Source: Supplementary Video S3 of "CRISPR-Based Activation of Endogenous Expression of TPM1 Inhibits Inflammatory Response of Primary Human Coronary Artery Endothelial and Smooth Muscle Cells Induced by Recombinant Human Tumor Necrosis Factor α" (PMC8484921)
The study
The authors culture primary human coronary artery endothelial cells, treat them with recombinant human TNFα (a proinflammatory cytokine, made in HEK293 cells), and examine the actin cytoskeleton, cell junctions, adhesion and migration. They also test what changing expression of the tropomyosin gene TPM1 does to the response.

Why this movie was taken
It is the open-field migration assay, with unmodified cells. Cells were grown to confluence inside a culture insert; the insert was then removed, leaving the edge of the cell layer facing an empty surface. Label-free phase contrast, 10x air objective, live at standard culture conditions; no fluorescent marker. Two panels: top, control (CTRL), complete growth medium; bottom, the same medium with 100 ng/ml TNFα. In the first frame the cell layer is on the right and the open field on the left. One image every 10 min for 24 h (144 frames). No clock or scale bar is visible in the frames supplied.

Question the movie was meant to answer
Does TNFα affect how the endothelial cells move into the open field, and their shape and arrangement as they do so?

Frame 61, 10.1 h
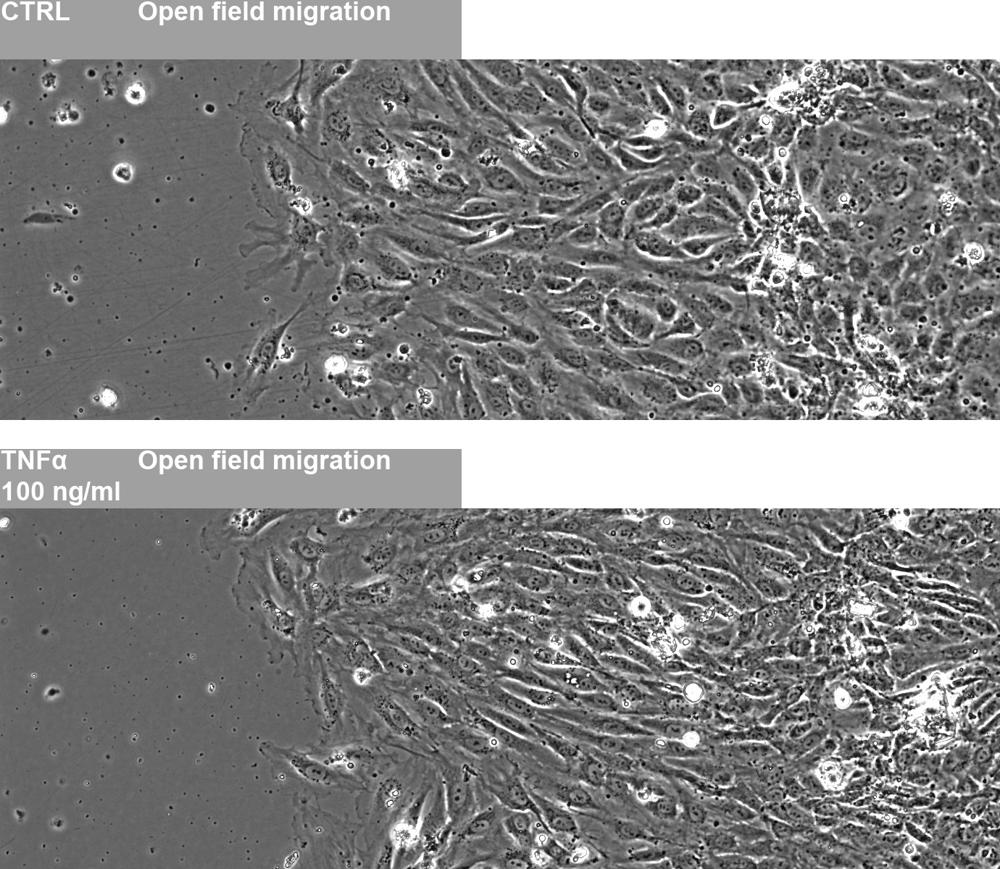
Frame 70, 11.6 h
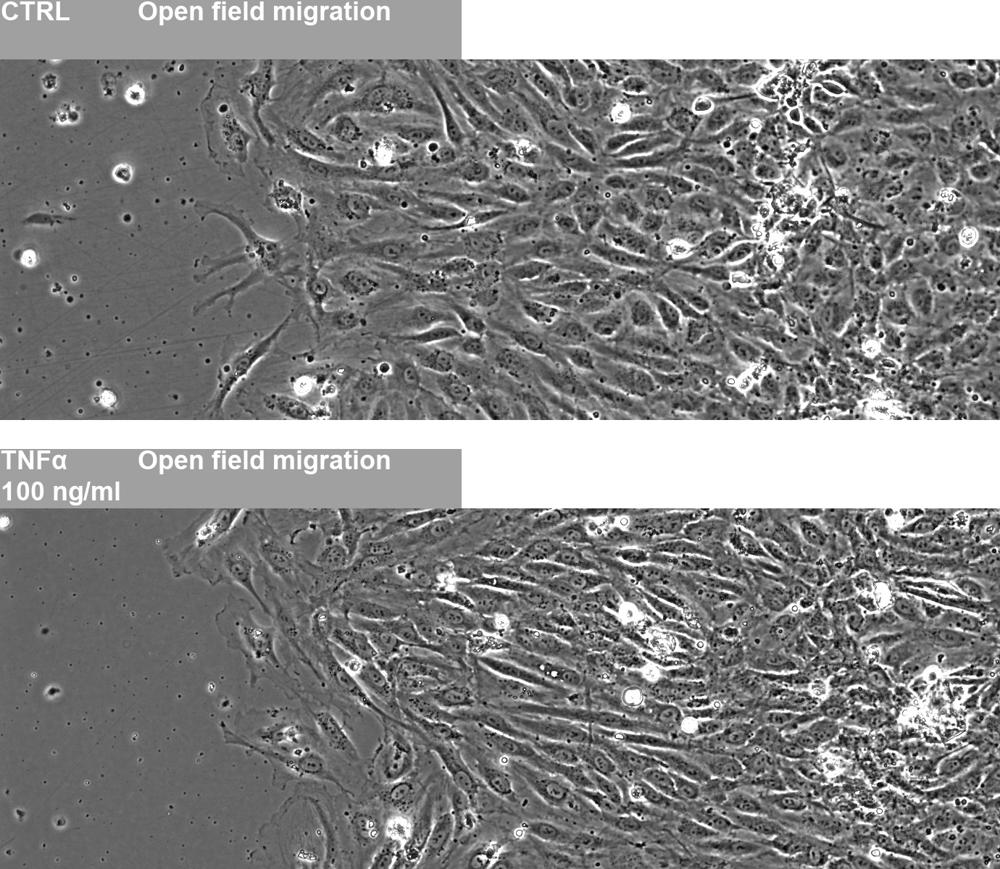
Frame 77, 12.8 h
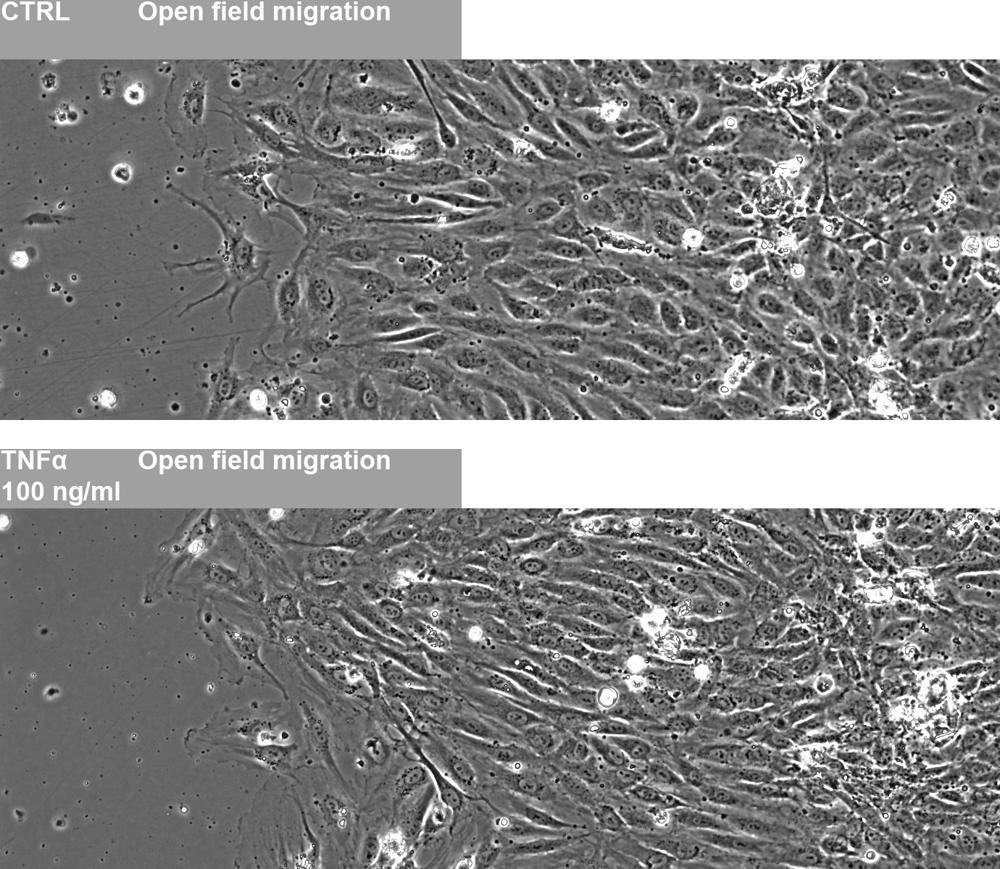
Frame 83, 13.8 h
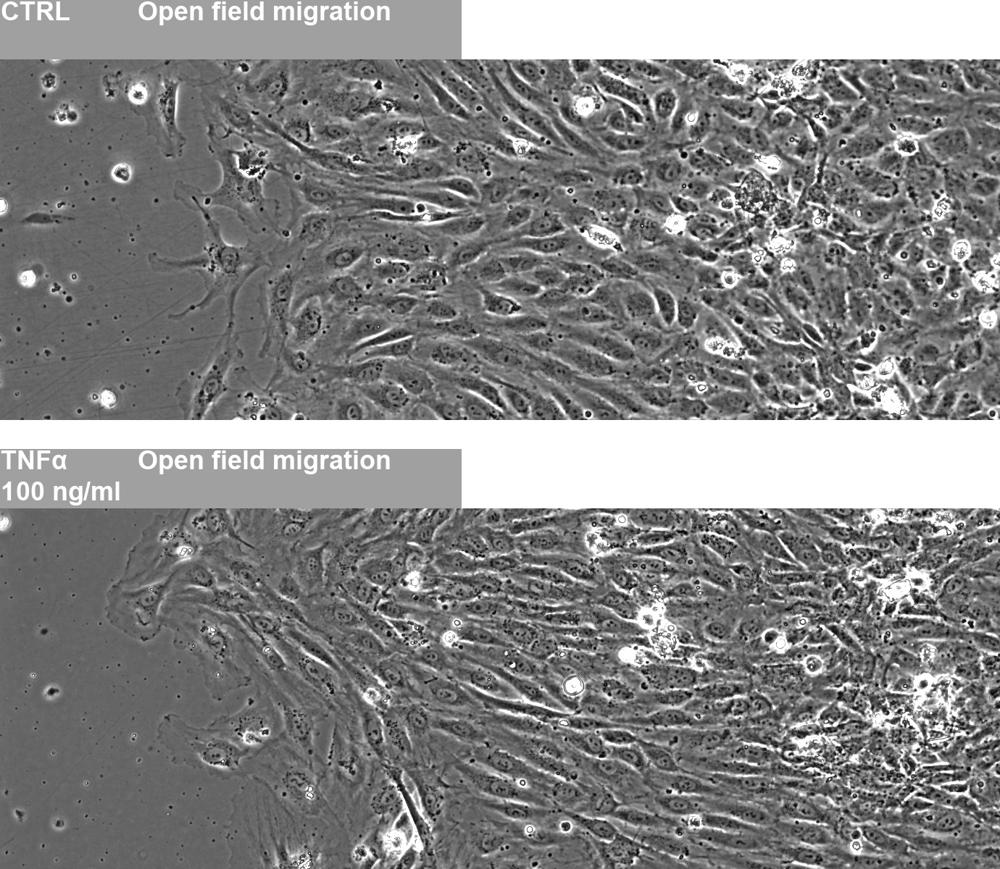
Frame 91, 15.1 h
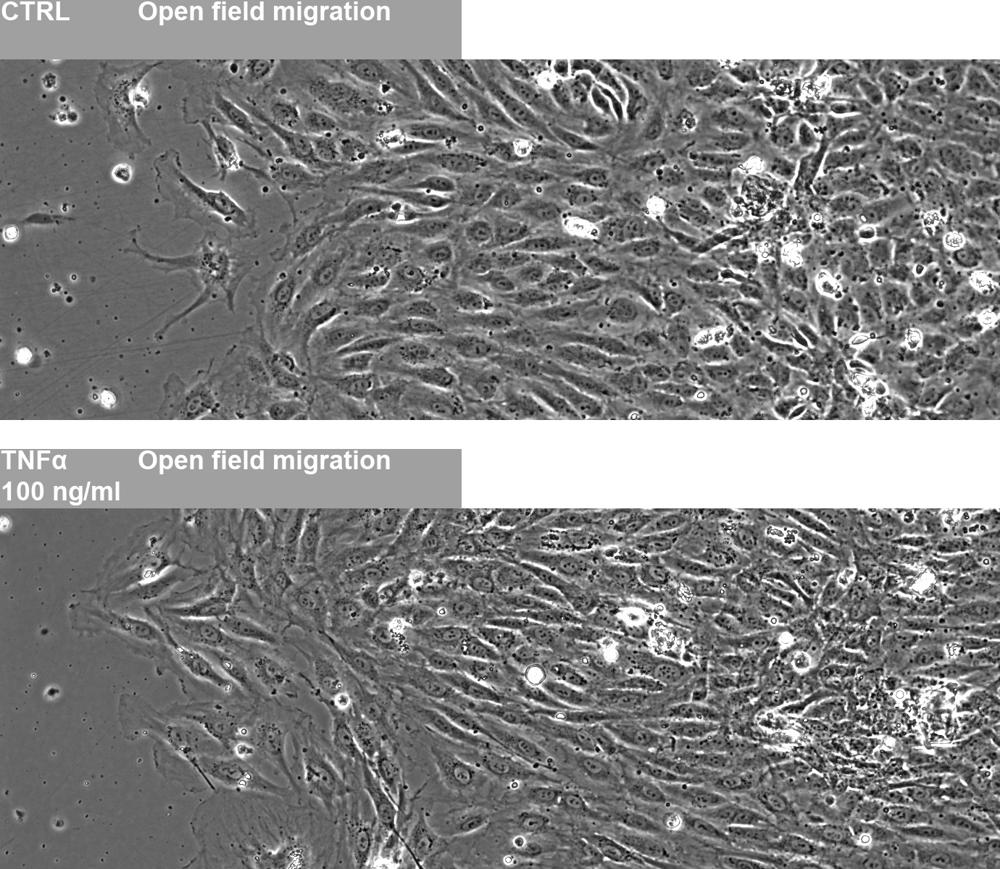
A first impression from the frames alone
The late TNFα lead looks like control slowing down rather than TNFα speeding up. Seen: by eye the TNFα front covers similar ground per hour from the start until its leader reaches the field limit. The control edge keeps pace for about the first 10-12 h, then gains much less as its edge cells detach, regain contact and turn along the margin. Inference: TNFα may not act as an accelerator here. It may preserve persistence and transmission of traction after the unmodified sheet begins to lose its outward drive. This is a different question from 'does TNFα raise speed', and a single 24 h endpoint would hide it. Caveat: one uneven edge per condition.

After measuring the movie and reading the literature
Untreated edge slows most; treated edge keeps going
In one field of each kind, the treated and untreated cell sheets cover similar ground for about 12 hours and then separate mainly because the untreated edge slows, but cells at the treated edge already move faster early on, so the treatment does more than preserve a starting speed.

This is one field per condition, with no replicate to open and nothing perturbed, so neither generality nor cause can be tested.

Within that limit the first reader's observation holds. Average front advance from 1 to 10 h is 33-35 µm/h in control and 31-33 with TNFα; from 12 to 17 h it is 7-9 against 23-25 (scale). The control slows in three of three thirds of its edge. Two corrections are needed. TNFα also eases, from about 33 to 23 after 8 h. And control's early average is lifted by a jump at 4-6 h where the outline absorbs debris; between 5 and 10 h it already runs slower (18-22 against 29-32).

The interpretation survives only in part. The treated front never speeds up, and treated edge cells keep their outward direction while control ones lose it (directedness 0.71 against 0.33-0.40 at 12-17 h). But treated edge cells are already faster at 2-10 h (28 against 20-24 µm/h, three of three thirds, though narrowly in two with one outline). In the wound movie both treated edges lead from the start. The authors' leader tracks show higher velocity and no straighter paths with TNFα. So TNFα does raise cell speed; why that gives no early lead of the front is unexplained.

I tested whether the control stall begins at the edge while the sheet behind keeps pushing. Pooled, it looks so: followers 200-400 µm back move outward at 14 µm/h against 11 in TNFα. By thirds it is clear only in the middle, where one multi-armed leader stops. The bottom edge changes little and in the top third followers slow too. The treated edge also stalls locally near 8.5-11 h in its bottom third, then recovers. Texture orientation at the margin did not differ. An edge-first stall is therefore a lead from one place, and its cause is untested. One odd leader and crowding both remain possible.

The source paper already says open-field migration is faster 'especially from ... the 12th hour', and Fig. 2F outlines this movie, showing control gaining little after 12 h. Fig. S3, 7 and 9 add no open-field speed over time. A later paper on the same cell types reports TNFα favouring directional persistence. What remains is a split by time of a published movie: useful as a caution about 24-h averages, ordinary as biology.

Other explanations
1. One-field accident, one stalled leader and detached cells (about 0.35). For: N=1; the edge-first pattern is clear only in the third holding that leader; HUVEC sheets are reported to advance at about constant 30 µm/h in 16-h experiments; TNFα also has a local stall, from which it recovers. Against: front slowing in 3 of 3 control thirds; lower control leader averages in Fig. 2G-I.

2. TNFα accelerates cells throughout (overlaps with the best reading; about 0.6 as a contributor). For: edge-band speed, wound movie, Fig. 2I. Against: front rate never rises and falls about 25% after 8 h; 200-400 px followers are equal early (20-21 in both), reach 27 only after 17 h.

3. Segmentation or debris artefact (about 0.1 for the late slowing; likely for the control jump at 4-6 h). Against: two methods, four thresholds, and the authors' own outlines, which nearly match to 12 h and then separate.

4. Field-limit truncation understates TNFα, so cannot create its lead.

5. Density, proliferation, cell loss: untested.

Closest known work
PMC8484921 (source, opened): nearest; states and plots the 12-h divergence in this movie. It does not separate control slowing from TNFα speeding.

PMC13164287 (opened): same primary cell types and dose; TNFα enhances Euclidean displacement and directional persistence, TGF-β1 raises velocity. Close to the reader's idea, but wound and confluent assays and whole-period averages.

PMC4776176 (opened): HUVEC sheets advance at about constant 30 µm/h after blocker removal; 'TNF' and 'tumor necrosis' returned no passages.

PMC5990758 (opened): division crowds sheets and slows migration; an ordinary cause of control slowing.

PMC4109844 (opened): backward waves of acceleration then direction; onset, not slowing.

Left as new: a rate-by-time split of one published movie.

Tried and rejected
A check segmentation gave no output; rewritten. 20-min flow gave 4-39% valid matches; replaced. Control break time rejected because of the debris jump. Leader percentile curves debris-sensitive. Margin orientation did not separate conditions (near 0 in both), so 'turning along the margin' rests on frames only. My first claim, that followers slow only after the edge everywhere, was tested by thirds and rejected as general. A late rise of TNFα follower speed at 12-17 h (18.3 to 22.4) disappeared once debris and unsegmented windows were removed (21 to 22).

